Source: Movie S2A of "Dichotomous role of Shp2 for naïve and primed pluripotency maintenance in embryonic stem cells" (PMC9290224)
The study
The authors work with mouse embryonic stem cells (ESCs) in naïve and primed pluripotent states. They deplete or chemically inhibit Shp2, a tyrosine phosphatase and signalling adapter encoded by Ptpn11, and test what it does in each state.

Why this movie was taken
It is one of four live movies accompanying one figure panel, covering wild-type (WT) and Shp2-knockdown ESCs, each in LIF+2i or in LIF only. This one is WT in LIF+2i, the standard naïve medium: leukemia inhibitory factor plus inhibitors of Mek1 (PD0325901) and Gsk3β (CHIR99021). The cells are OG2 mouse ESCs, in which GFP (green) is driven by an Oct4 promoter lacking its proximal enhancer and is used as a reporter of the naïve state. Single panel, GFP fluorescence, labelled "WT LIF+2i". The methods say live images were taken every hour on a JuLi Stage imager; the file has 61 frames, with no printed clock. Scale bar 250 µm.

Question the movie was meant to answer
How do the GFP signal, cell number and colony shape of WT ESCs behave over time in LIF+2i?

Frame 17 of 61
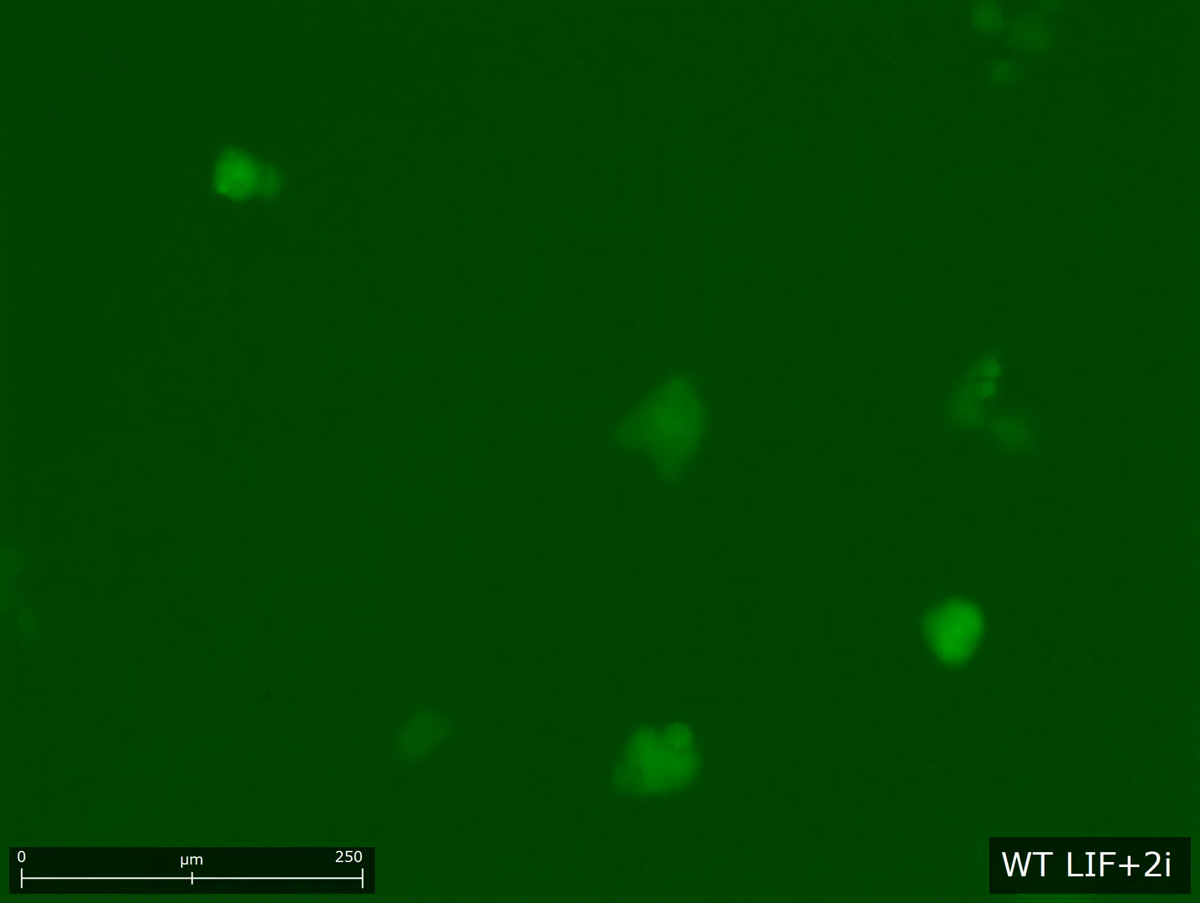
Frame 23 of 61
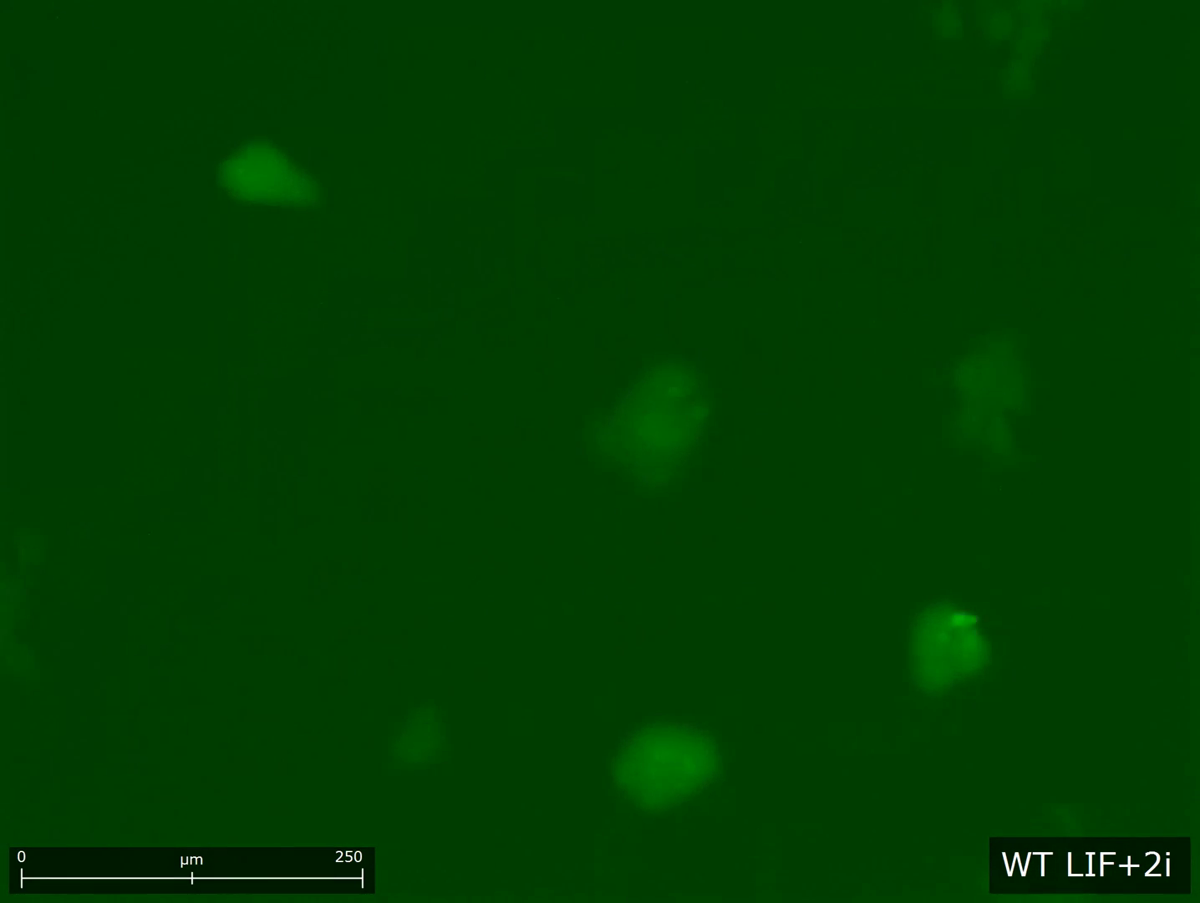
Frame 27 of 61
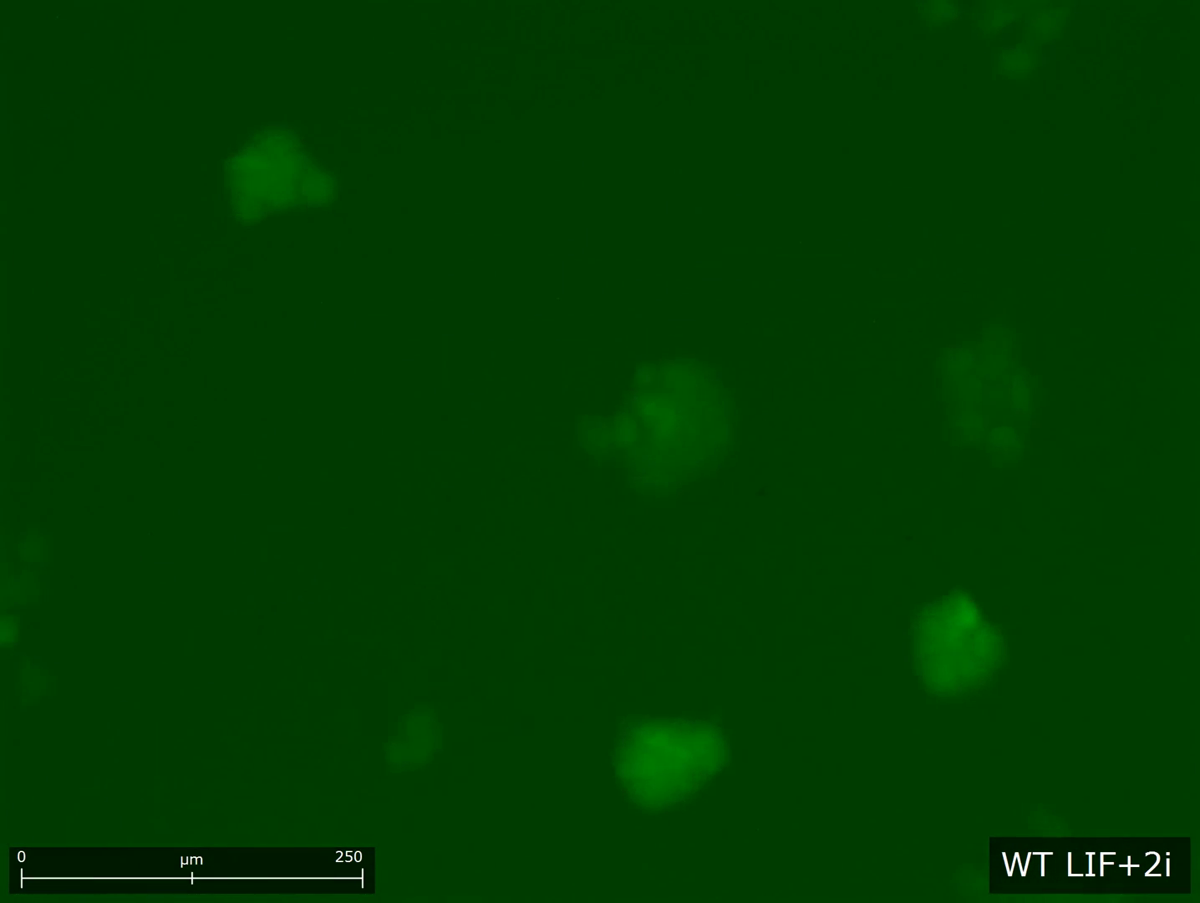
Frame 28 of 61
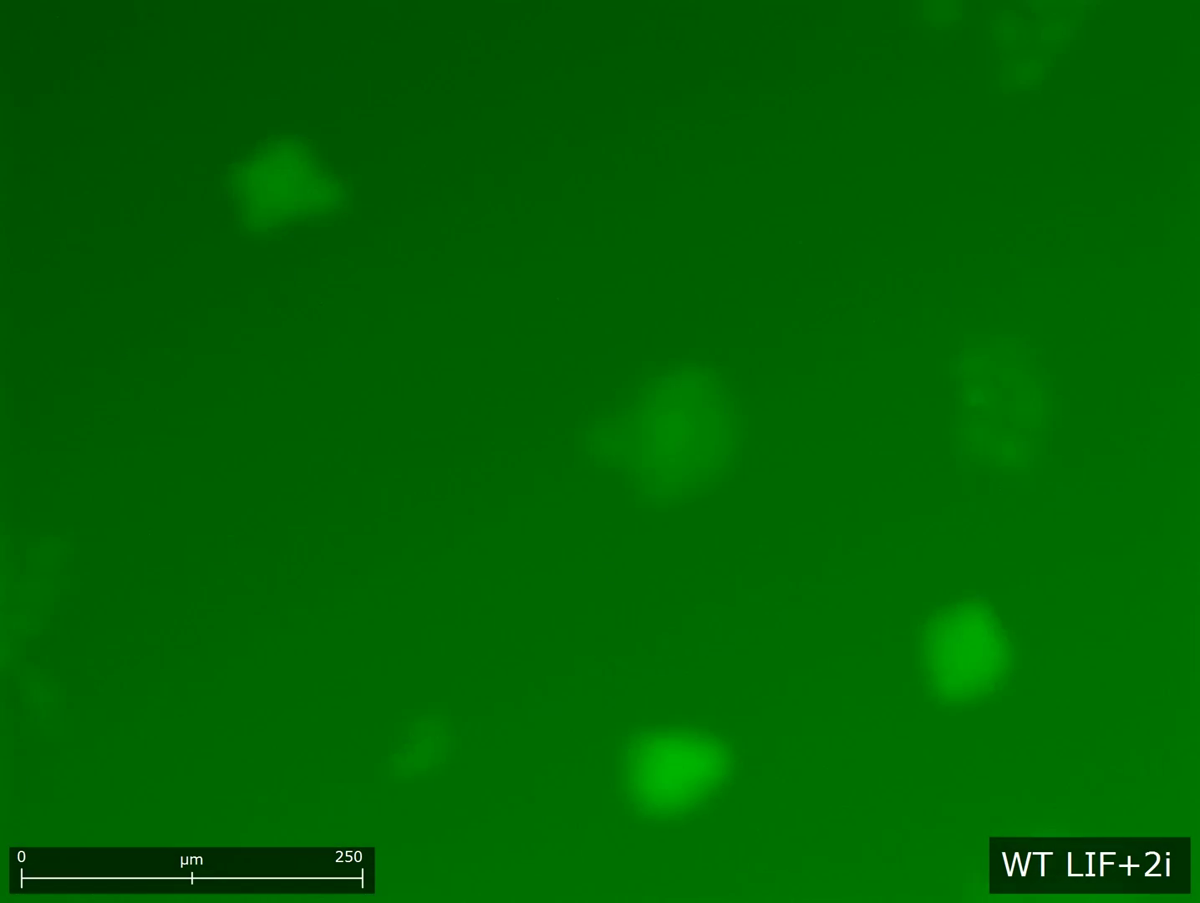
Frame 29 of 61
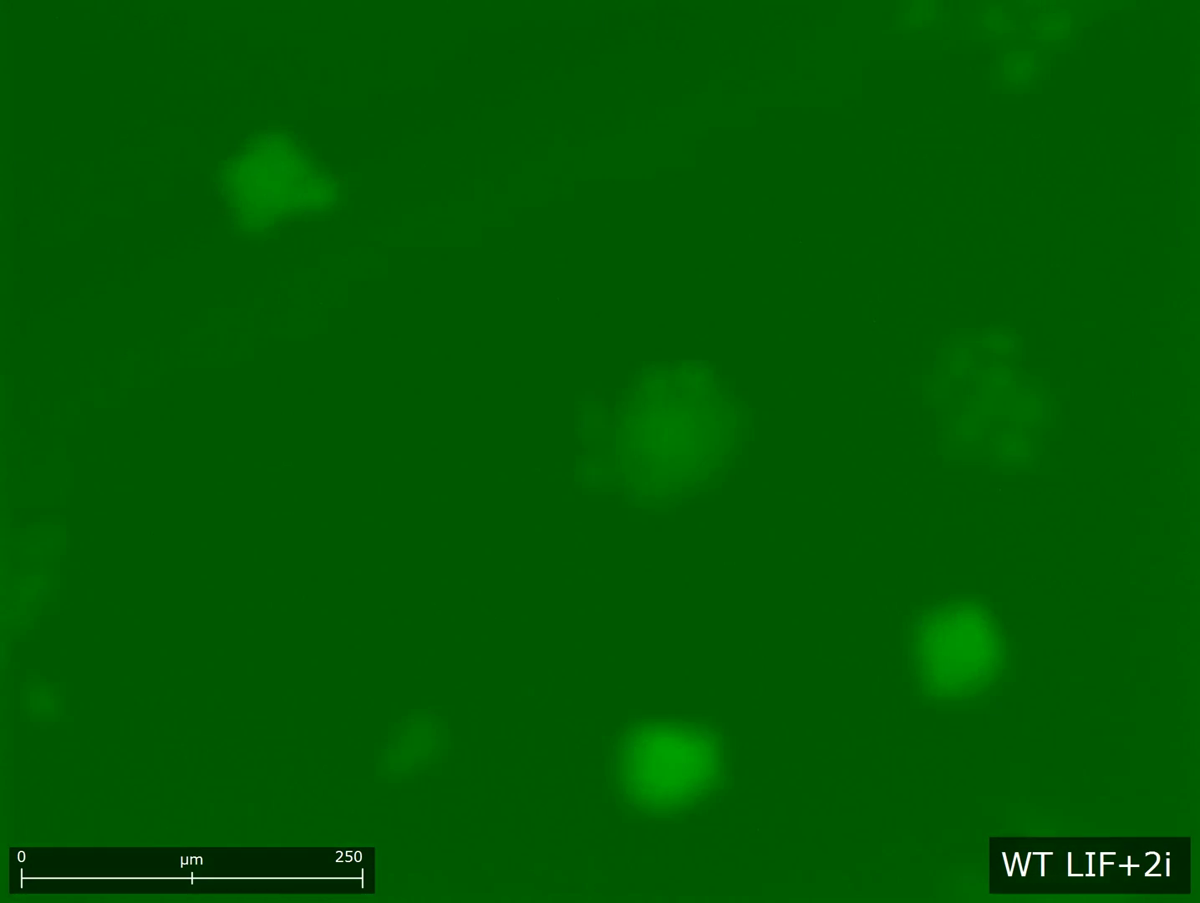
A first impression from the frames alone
Loosening and rounding recur about every 12–14 frames over four rounds. Bright round bodies or loosening appear near frames 16, 30–31, 42–45 and 54–57, with mostly closed outlines between. One clone dividing in near-synchrony would explain the spacing, which matches the known ESC doubling time. Such synchrony would normally be expected to blur as cycle lengths vary between sisters. Its persistence to the fourth round would mean unusually uniform cycle lengths in LIF+2i, or coupling between neighbours. Cleavage is not resolved here, so periodic contraction or blebbing remains possible. The second burst also follows a probable medium change by about two hours.

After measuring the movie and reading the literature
One stem-cell colony shows 12-hour rounding bursts
In one of 31 mouse stem-cell colonies measured, cells rounded up in three clear bursts about 12 hours apart, most likely because related cells were still dividing at nearly the same time, but division was not followed cell by cell.

The decisive test, nuclear tracking of divisions, cannot be run on this film, and the rhythm does not survive correction for every colony measured. What is left is one well-seen example.

Naive mouse ESCs grow as compact colonies. In the upper-left colony the outline alternates between smooth and a loosened cluster of bright round cells. A strict count gives three bursts, f30-36, f42-46 and from f54, with no bodies at f37-41 and f47-53; the centres lie 12.0 and 12.6 frames apart, about 12 h at the stated hourly imaging. A looser count leaves 1-6 bodies in the troughs and does not fall after f54. The reader's first round, near f16, is a change of shape only. So three of four rounds are confirmed, in 1 of 31 colonies in four movies. Shuffle p values of 0.0025-0.02 become 0.08-0.63 when multiplied by 31.

Focus alone does not explain it, because the other colonies do not follow. A background jump at f27-28, probably fresh medium, may have sharpened the f30 burst but not the later two.

Mitosis is the likeliest cause. Round bodies lie in equal pairs (f57), the spacing fits the reported 11-14 h cycle, and in one resolved LIF-only colony such rounding precedes pairs and more cells. Several results do not fit neatly. Body totals of 31, 26 and 36 do not double. Area rises faster in two bursts, but also in the f20-27 gap. In the resolved LIF-only colony rounding is already spread over several hours by the second round.

The claim that persistence implies unusual uniformity or coupling is untested. Independent cells with 8-12% cycle variation reproduce the coherence, provided that they share about three earlier rounds, and that history is an assumption: frame 1 already shows a clump. Coupling is not required.

The passages read and Fig. 2 do not report the bursts; Additional file 1 was not available. The nearest paper opened tracked synchronous ESC divisions that weaken with each round; others report correlated cycles in sisters and more distant kin. A report that MEK inhibition lowers this correlation is a reason to track single-cell clones with and without PD0325901, but no conflict is shown here. I score it as one further example of a known behaviour.

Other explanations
1) Contraction or blebbing without division: 0.1. For: cleavage not followed; body totals do not double. Against: pair-like bodies, cell-cycle spacing, S2C resolved rounding. 2) Focus or display: 0.03 for this colony. Against: low correlation with the other colonies. For: those four correlate with one another (0.21-0.55), so a field-wide component exists, and f28-29 blur sharpens the f30 onset. 3) Medium change (f27-28 jump): 0.15 as contributor to the f30 burst. For: three colonies change texture about f30-32. Against: no jump before f42 or f54. 4) Apoptotic bodies: minor contributor; small fragments f54-61. 5) Active coupling between cells: 0.05; untested and not required. 6) Chance in the best of 31 colonies, i.e. loosely clustered mitoses that happen to look periodic: 0.2; only two intervals, corrected p 0.08-0.63. These can overlap.

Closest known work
Nearest: PMC5833898 (opened): mouse ESC lineages in maintenance medium divide synchronously over successive divisions, weakening with each. Same phenomenon, tracked cell by cell; left as new is only one example at colony level, in 2i, over three bursts, without tracking. PMC6541595 (opened): sister cycle lengths strongly correlated in 2i+LIF; no colony-level bursts in the passages read. PMC7018508 (opened): mouse ESC cycle lengths correlated among distant relatives through inherited size and speed; a mechanism without coupling. PMC9417417 (opened): MEK inhibitor PD03 reduces or removes sister and cousin correlation; 2i contains it, but cycle-length correlation was not measured here, so no contradiction is shown. PMC8349555 (opened): round metaphases and peripheral divisions in 2i+LIF colonies; no timing across a colony.

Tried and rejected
First spot detector and area mask drifted with the background; replaced. Right-upper colony considered as a second case (texture peaks about f17, 30, 41, 53; r=0.42 at lag 11) and not counted: it correlates with the middle (0.47) and right (0.50) colonies, so shared focus may contribute, and its strict counts show no clean troughs. One S1A colony has higher coherence than this one (0.77 against 0.72); I set it aside after the fact, because it has 18 body-frames and its period lies at the edge of the search range. One KD colony has r=0.72 at lag 10 but only 4 late body-frames. Simulation with little shared history was uninformative.

